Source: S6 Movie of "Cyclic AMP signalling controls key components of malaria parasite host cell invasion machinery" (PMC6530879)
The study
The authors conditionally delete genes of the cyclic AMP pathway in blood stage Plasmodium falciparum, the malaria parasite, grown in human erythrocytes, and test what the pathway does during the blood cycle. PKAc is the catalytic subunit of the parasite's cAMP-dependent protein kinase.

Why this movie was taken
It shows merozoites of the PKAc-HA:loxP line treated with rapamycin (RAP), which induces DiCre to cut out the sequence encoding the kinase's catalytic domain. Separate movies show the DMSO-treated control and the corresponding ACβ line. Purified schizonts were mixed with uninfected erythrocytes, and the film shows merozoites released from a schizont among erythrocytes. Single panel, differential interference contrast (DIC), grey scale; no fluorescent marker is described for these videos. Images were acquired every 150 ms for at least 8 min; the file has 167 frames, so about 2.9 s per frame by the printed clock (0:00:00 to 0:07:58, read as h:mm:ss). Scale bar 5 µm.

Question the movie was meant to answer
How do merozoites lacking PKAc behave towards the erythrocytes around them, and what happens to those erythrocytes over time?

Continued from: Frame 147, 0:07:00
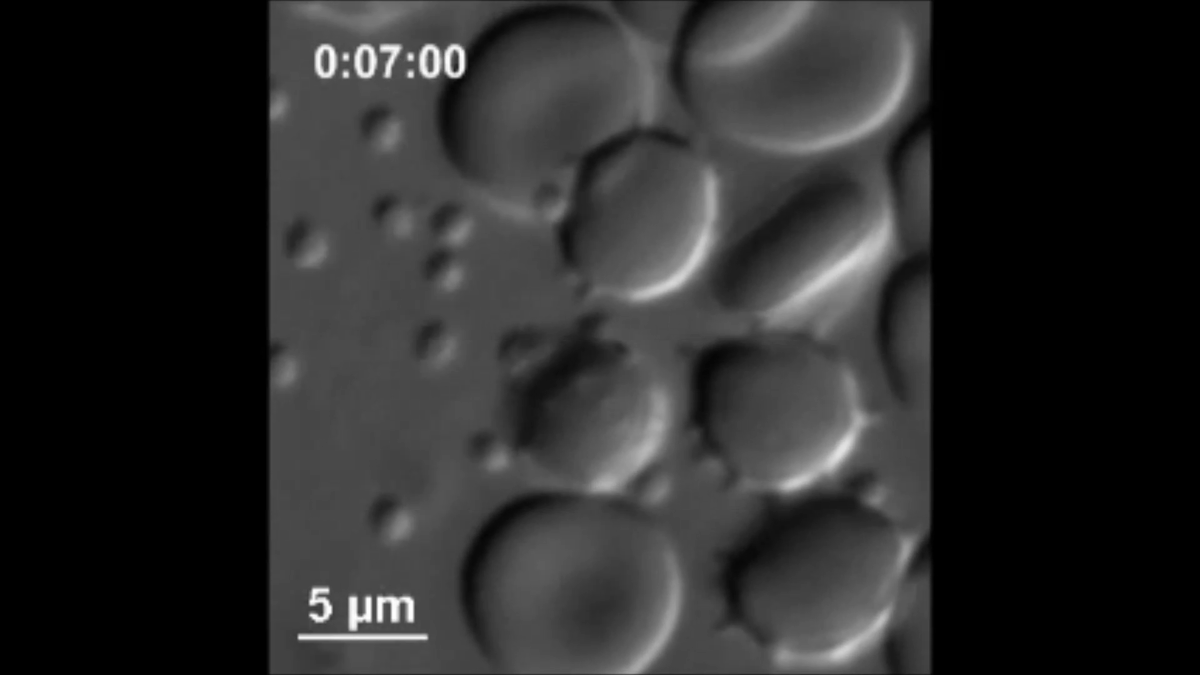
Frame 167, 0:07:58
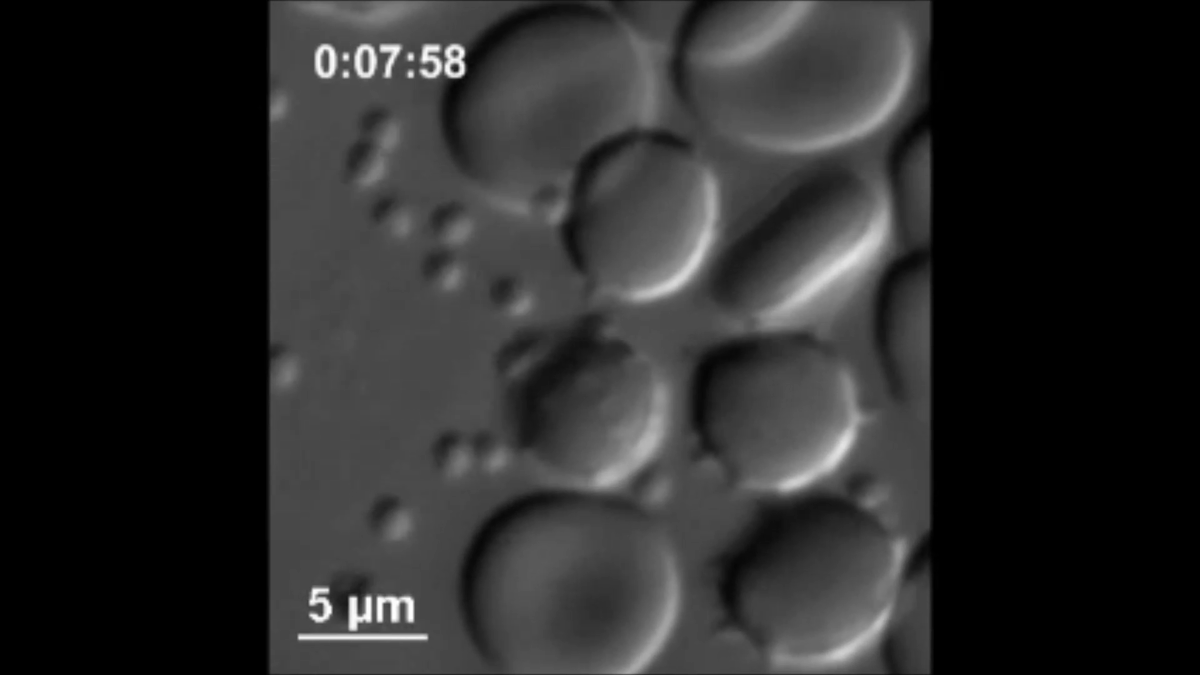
By the end of the film, nearly 8 minutes after the first frame, no entry has been seen, merozoites still lie outside, and the altered erythrocytes hold their shapes rather than recovering. The first host keeps its attached parasites. The right and scalloped cells keep their spicules, and the upper cell stays nearly smooth but narrow, its merozoite still beside it. None regains a dimple or its earlier width. Normal echinocytes recover in 5–10 minutes, whereas hosts of AMA1–RON2-blocked merozoites can fail to after 30 (PMC4344246), so this film is too short to tell.

One free merozoite drifts down and by 7:15 sits against the parasite beside the first host, where it stays. Others shift among their siblings, probably by Brownian motion and surface stickiness.

Together, release, adhesion, deformation and host responses appear to survive PKAc loss while entry is not seen. In the matching DMSO film parasites are marked entering several erythrocytes within about two minutes, and their hosts also become rounded or spiculed, so the missing step, not the crenation, distinguishes the mutant. That fits a block at or after junction formation, possibly through unphosphorylated AMA1, though neither is visible here.

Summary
Merozoites must leave their schizont, grip a fresh erythrocyte, signal to it, form a junction and drive inside. At 0:00:00 the PKAc-deleted merozoites are already out, and they scatter within about 20 s. Some stay at erythrocyte surfaces. The host below the release site crenates from 1:20, is folded by 2:01, and briefly rocks at 5:01–5:06. The upper erythrocyte is vigorously deformed beside a merozoite at 1:18–1:41, then holds that parasite at its edge and is scalloped by 4:29. The right one loses its dimple from about 3:00 while a merozoite-sized spot stays at one site, and crenates from 5:35. A scalloped neighbour, already misshapen at the start, also worsens.

The later smoothing is not recovery. By 7:58 the three hosts and the scalloped cell are rounder, and the three hosts are clearly narrower than at 0:00:00, with no dimples visible. They have probably moved toward spheroechinocytes or spherocytes. The upper cell's merozoite moves inward with its retreating edge and stays beside it, outside. No entry is seen.

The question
The movie answers the question largely. PKAc-deleted merozoites disperse, appear to adhere and deform their hosts, but none is seen to enter over nearly 8 minutes. Merozoite-sized bodies still lie outside the hosts at 2:01, 4:29, 6:01 and 7:58. Three nearby erythrocytes crenate in turn (2:01, 4:29, 6:01), then become rounder and narrower without regaining their original form by 7:58. In the matching DMSO film parasites are marked entering several erythrocytes within about two minutes of the first frame. The pattern fits host signalling without completed invasion, as when AMA1–RON2 binding is blocked (PMC4344246).

It does not show rhoptry discharge, junction formation or AMA1 phosphorylation. A hidden entry cannot be excluded in the crowded first host or at the right cell's fixed spot, because parasites marked as entering in the DMSO film look similar. The scalloped neighbour limits attribution of every shape change to parasites.

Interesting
1. Affected hosts end as near-spheres. The upper cell narrows from about 8 to 6 µm, while the smooth lower cell keeps its width. Hosts in the DMSO film also become rounded or spiculed, so this is probably a general response and not special to the mutant. With no invading vacuole to take up membrane, area could be packed into spicules or shed, or the volume could change. Volume imaging with a membrane dye would separate these.

2. The right cell changes long before it crenates. Its dimple shading falls by about a quarter at 3:00 and two-thirds by 5:06, while the lower cell's is constant and the spot stays within about half a micrometre. A parasite held on its face may be delivering material slowly. One cell gives low confidence. A rhoptry marker such as tagged RON3 with three-dimensional membrane imaging would show whether it is outside, embedded or inside.

3. The lower erythrocyte stays smooth despite repeated contacts, while the scalloped cell worsens before any visible contact. Contact may need proper apical engagement, and stressed cells may be predisposed or respond to released material. Both are guesses. RH5-blocking antibody, egress supernatant alone and parasite-free cells would separate them.

